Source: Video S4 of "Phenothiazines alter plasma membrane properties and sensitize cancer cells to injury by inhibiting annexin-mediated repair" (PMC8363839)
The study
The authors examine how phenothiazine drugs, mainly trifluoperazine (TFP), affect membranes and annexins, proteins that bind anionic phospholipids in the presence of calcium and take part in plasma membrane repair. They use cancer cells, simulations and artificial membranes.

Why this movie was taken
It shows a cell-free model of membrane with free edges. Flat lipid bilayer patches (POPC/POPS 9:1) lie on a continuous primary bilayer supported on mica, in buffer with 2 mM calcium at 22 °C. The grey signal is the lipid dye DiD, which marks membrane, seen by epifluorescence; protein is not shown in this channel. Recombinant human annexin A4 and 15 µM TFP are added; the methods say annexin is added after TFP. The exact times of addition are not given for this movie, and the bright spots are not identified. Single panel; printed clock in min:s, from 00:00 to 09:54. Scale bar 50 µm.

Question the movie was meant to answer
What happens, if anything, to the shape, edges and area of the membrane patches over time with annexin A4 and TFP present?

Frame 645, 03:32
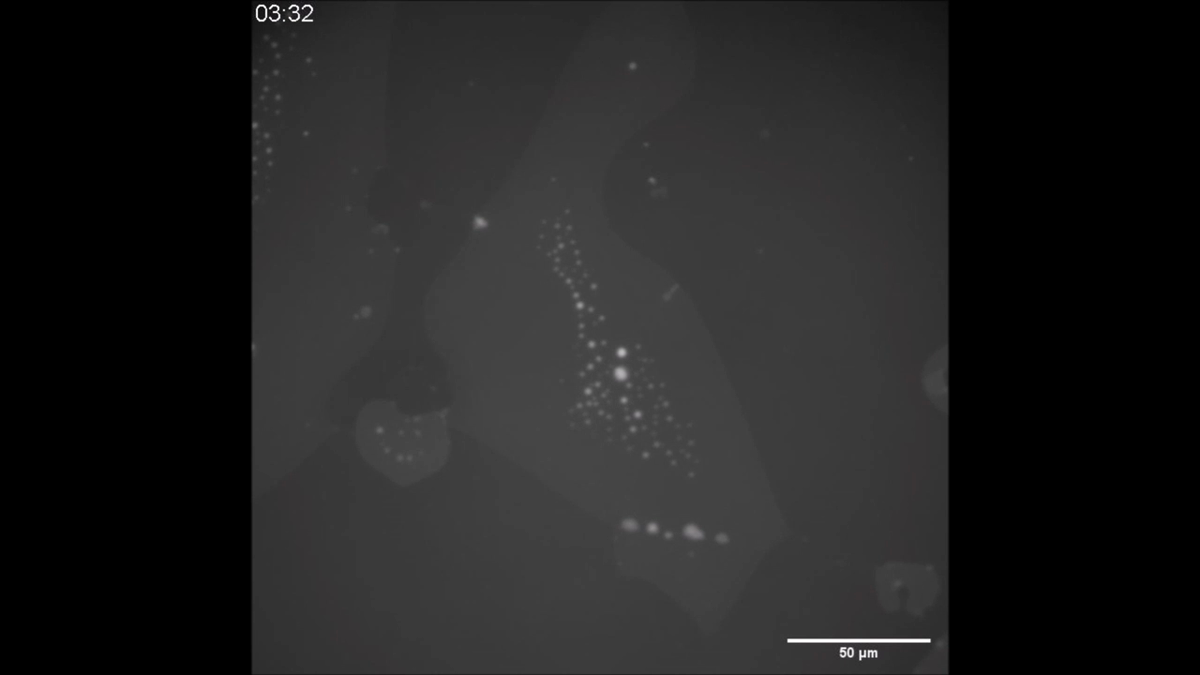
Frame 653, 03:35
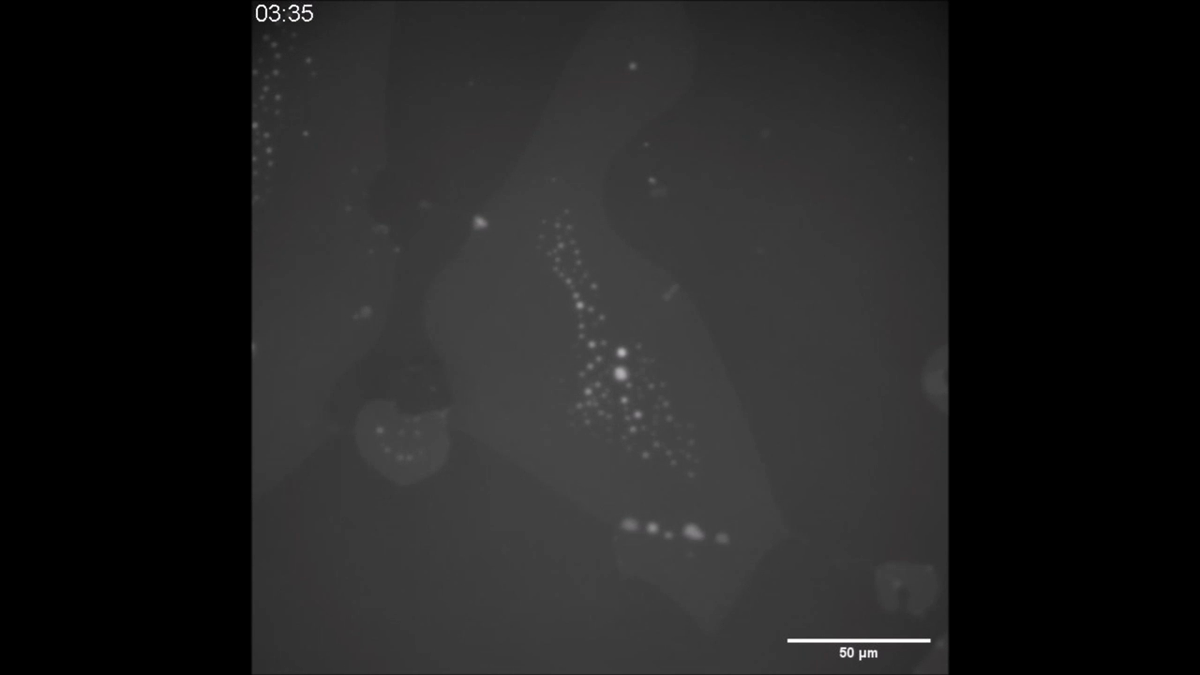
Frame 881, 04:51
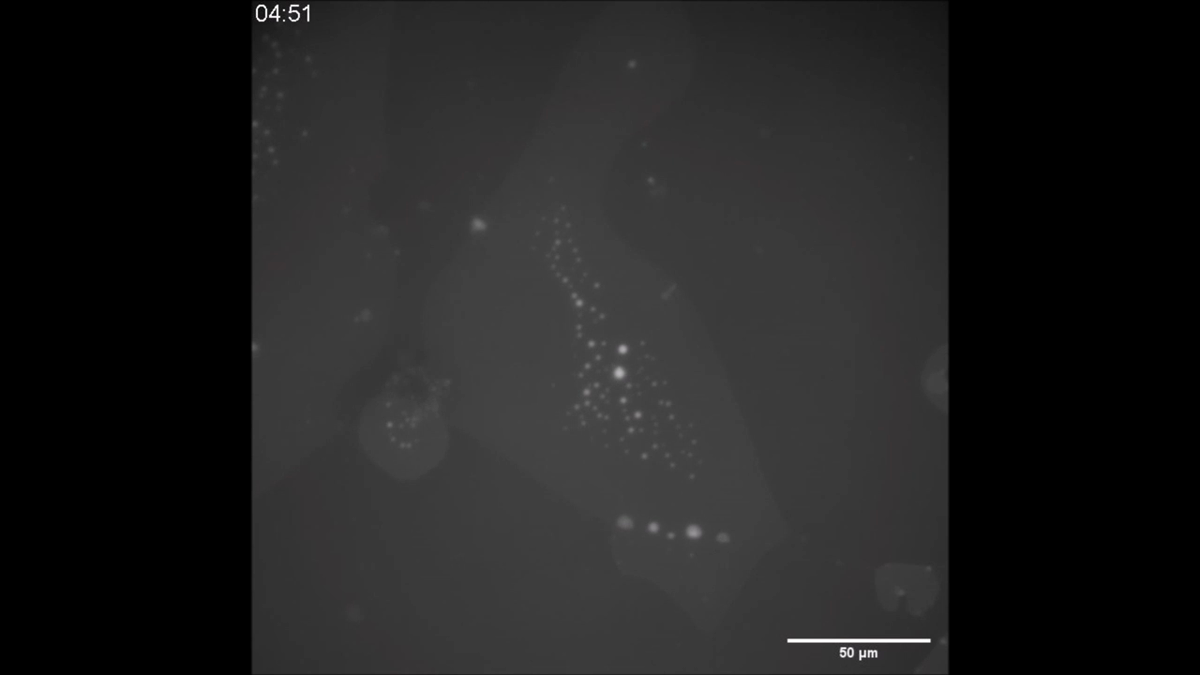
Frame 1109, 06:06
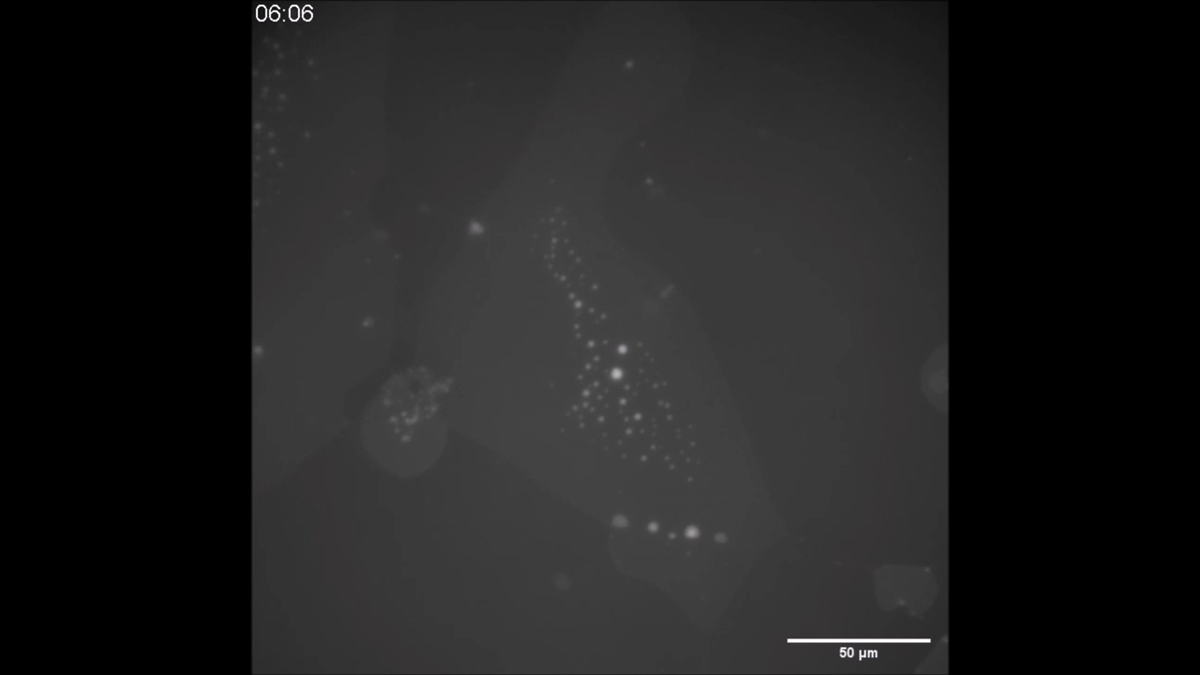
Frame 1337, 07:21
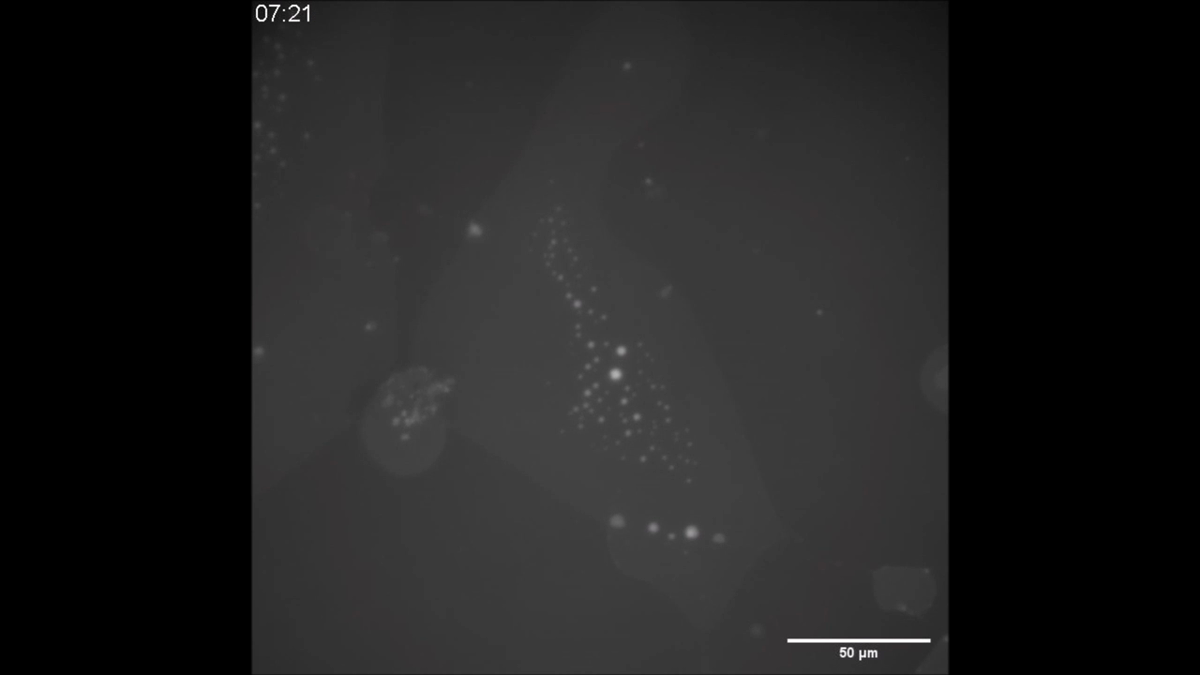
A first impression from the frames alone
The small left patch advances into a dark hollow and crumples there into irregular clumps that never round up. From about 03:05 DiD-rich dots appear in the hollow. By 06:06 they form a clumped mesh, and by 07:21 the dark centre is largely filled. Older spots in the patch move toward the hollow, and the left and lower borders follow by 1-2 µm. The outline grows by roughly a tenth to a fifth, so membrane is relocated into the hollow while other patches lose area or stand still. The clumps stay irregular to the end, although merged bodies in the central patch round up. Fluid lipid excess should relax, so something probably holds these folds: annexin A4 bridging, adhesion to the substrate, or TFP-altered lipid. Annexin is not visible, so the cause is inference.

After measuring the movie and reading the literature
Small membrane patch gathers into a lasting crumple
In one small membrane patch in a cell-free test with annexin A4 and the drug trifluoperazine, membrane drains towards a neighbouring gap and gathers there into bright clumps whose two largest bodies stay irregular to the end of the movie, for a cause this movie cannot show.

First, what is missing: annexin is not imaged in this movie, and no TFP-only, annexin-only or chelation control has this geometry. The cause is untested, and the event is one patch: 1 of 3 gaps in this movie, 0 of 3 other bilayer movies.

Within that limit the event is real. A small bright patch, wedged between two larger ones, borders a dark hollow. From about 01:05 its spots start to move towards the hollow. All 8 spots that could be followed to frame 893 or later do so, 5 of them by 10.6-14 µm; 15 others were lost early. From about 03:00 new DiD-rich dots appear in the hollow, fixed and clear of the patch, which reaches them only near 04:30-05:00. The area then fills and ends brighter than the flat patch. The flat body shrinks while the whole outline grows from 723 to about 1000 µm², partly helped by a falling threshold and a small brightness step. Borders move about 3 µm after frame 565, against reference movement under 0.8 µm.

So the first reader was right about the event, low on the sizes, and only half right that the patch 'advances': membrane drains towards separate nuclei. Nor is it clearly pure relocation, as total dye rises about 29% uncorrected, an approximate figure.

'Never round up' needs narrowing. The two largest bodies stay irregular and the pattern is nearly frozen after 07:20, but smaller bodies do become round. One merged central body rounded in about 30 s, while another central object stayed long for minutes. That something holds the folds is inference.

Two explanations remain close. Residual annexin A4 may bridge and fold sheets: the paper's other patch shows faint annexin-GFP on its spots and the mean area still falls. Or TFP alone expands membranes, jamming excess in a gap that the left patch's edge narrows. Against either as a general effect, a notch in another patch closes smoothly and a hole elsewhere stays open. A full hole in the primary bilayer is unlikely. The small patch may be a double sheet, a special case.

The paper does not describe this, and its phrase 'completely inhibited' fits it poorly, but one odd patch is weak evidence. The nearest opened work, PMC6037701, shows folding by annexins A1, A2 and A6 in the same assay; irregular bright bodies also occur in S1 without TFP. What is left as new is one crumple under ANXA4 plus TFP. I rate it a new case of a known kind.

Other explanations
1. TFP-driven expansion without annexin, excess membrane jammed between patches: ~38%. For: the paper measures TFP-alone growth of ~10-30% and bright spots (Fig. 4A, D); the outline grows ~40%; the left patch edge advances 24 px raw (8.5 µm) into the hollow (frames 565 to 1337). Against: this patch's flat body shrinks and its spots converge; Fig. 4 shows no such crumple.

2. Vesicles or lipid debris adhering in the hollow, then touched by the patch: ~12%. For: first dots are separate; off-patch dots in S2; total DiD rises. Against: a localised fixed group that appears after convergence began, while the patch loses area.

3. Healing of a hole in the primary bilayer: ~5%. The hollow is only ~1-1.5 grey levels below the corridor, versus 5-6 at the left-patch edge.

4. Drift, focus or compression: ~5%, for details only; references moved under 0.8 µm from frame 565.

Inference: the small patch's step is about twice the left patch's (~12 v ~6), so it may be a double sheet or flattened vesicle, a special case under any rival.

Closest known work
Nearest opened: PMC6037701 (passages). Same assay; ANXA1, A2 and A6 fold or bleb patches at defects and edges, leaving bright structures, and ANXA4 rolls edges. Left as new: a crumple under ANXA4 plus TFP, in one patch, starting from separate dots off the patch.
PMC5696365 (opened, passages): ANXA6 gives in-plane folding and shrinkage attributed to bridging; ANXA4 trimer mutant rolls >10 times slower. Differs: A6, no TFP.
PMC9800579 (opened, passages): patch-primary crosslinking set against ANXA4 rolling. Differs: mixtures, no drug.
PMC8363839 (source, opened): TFP-alone expansion and bright spots.
PMC10701681 (opened, passages): phenothiazine review, nothing closer.
PMC9733850 and PMC6957514 (search openings only; not opened): buckling of compressed stacked bilayers; annexin V lipid phase transition.

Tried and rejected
Hollow as a full hole in the primary bilayer: step too small. Drift as the cause of border motion after frame 565: references moved under 0.8 µm; before that, windows disagree by several pixels, so early border motion is not relied on. One drift window contained the scale bar and was redone. First automatic mask leaked and was replaced by a bounded ROI. Pure relocation with constant dye: total rises +29% raw, approximate. First dots as pieces pushed off the patch front: they are fixed and separate. Gap closure as sufficient cause: another notch closes smoothly. Seven literature searches found no report of this event; that is not proof of absence.

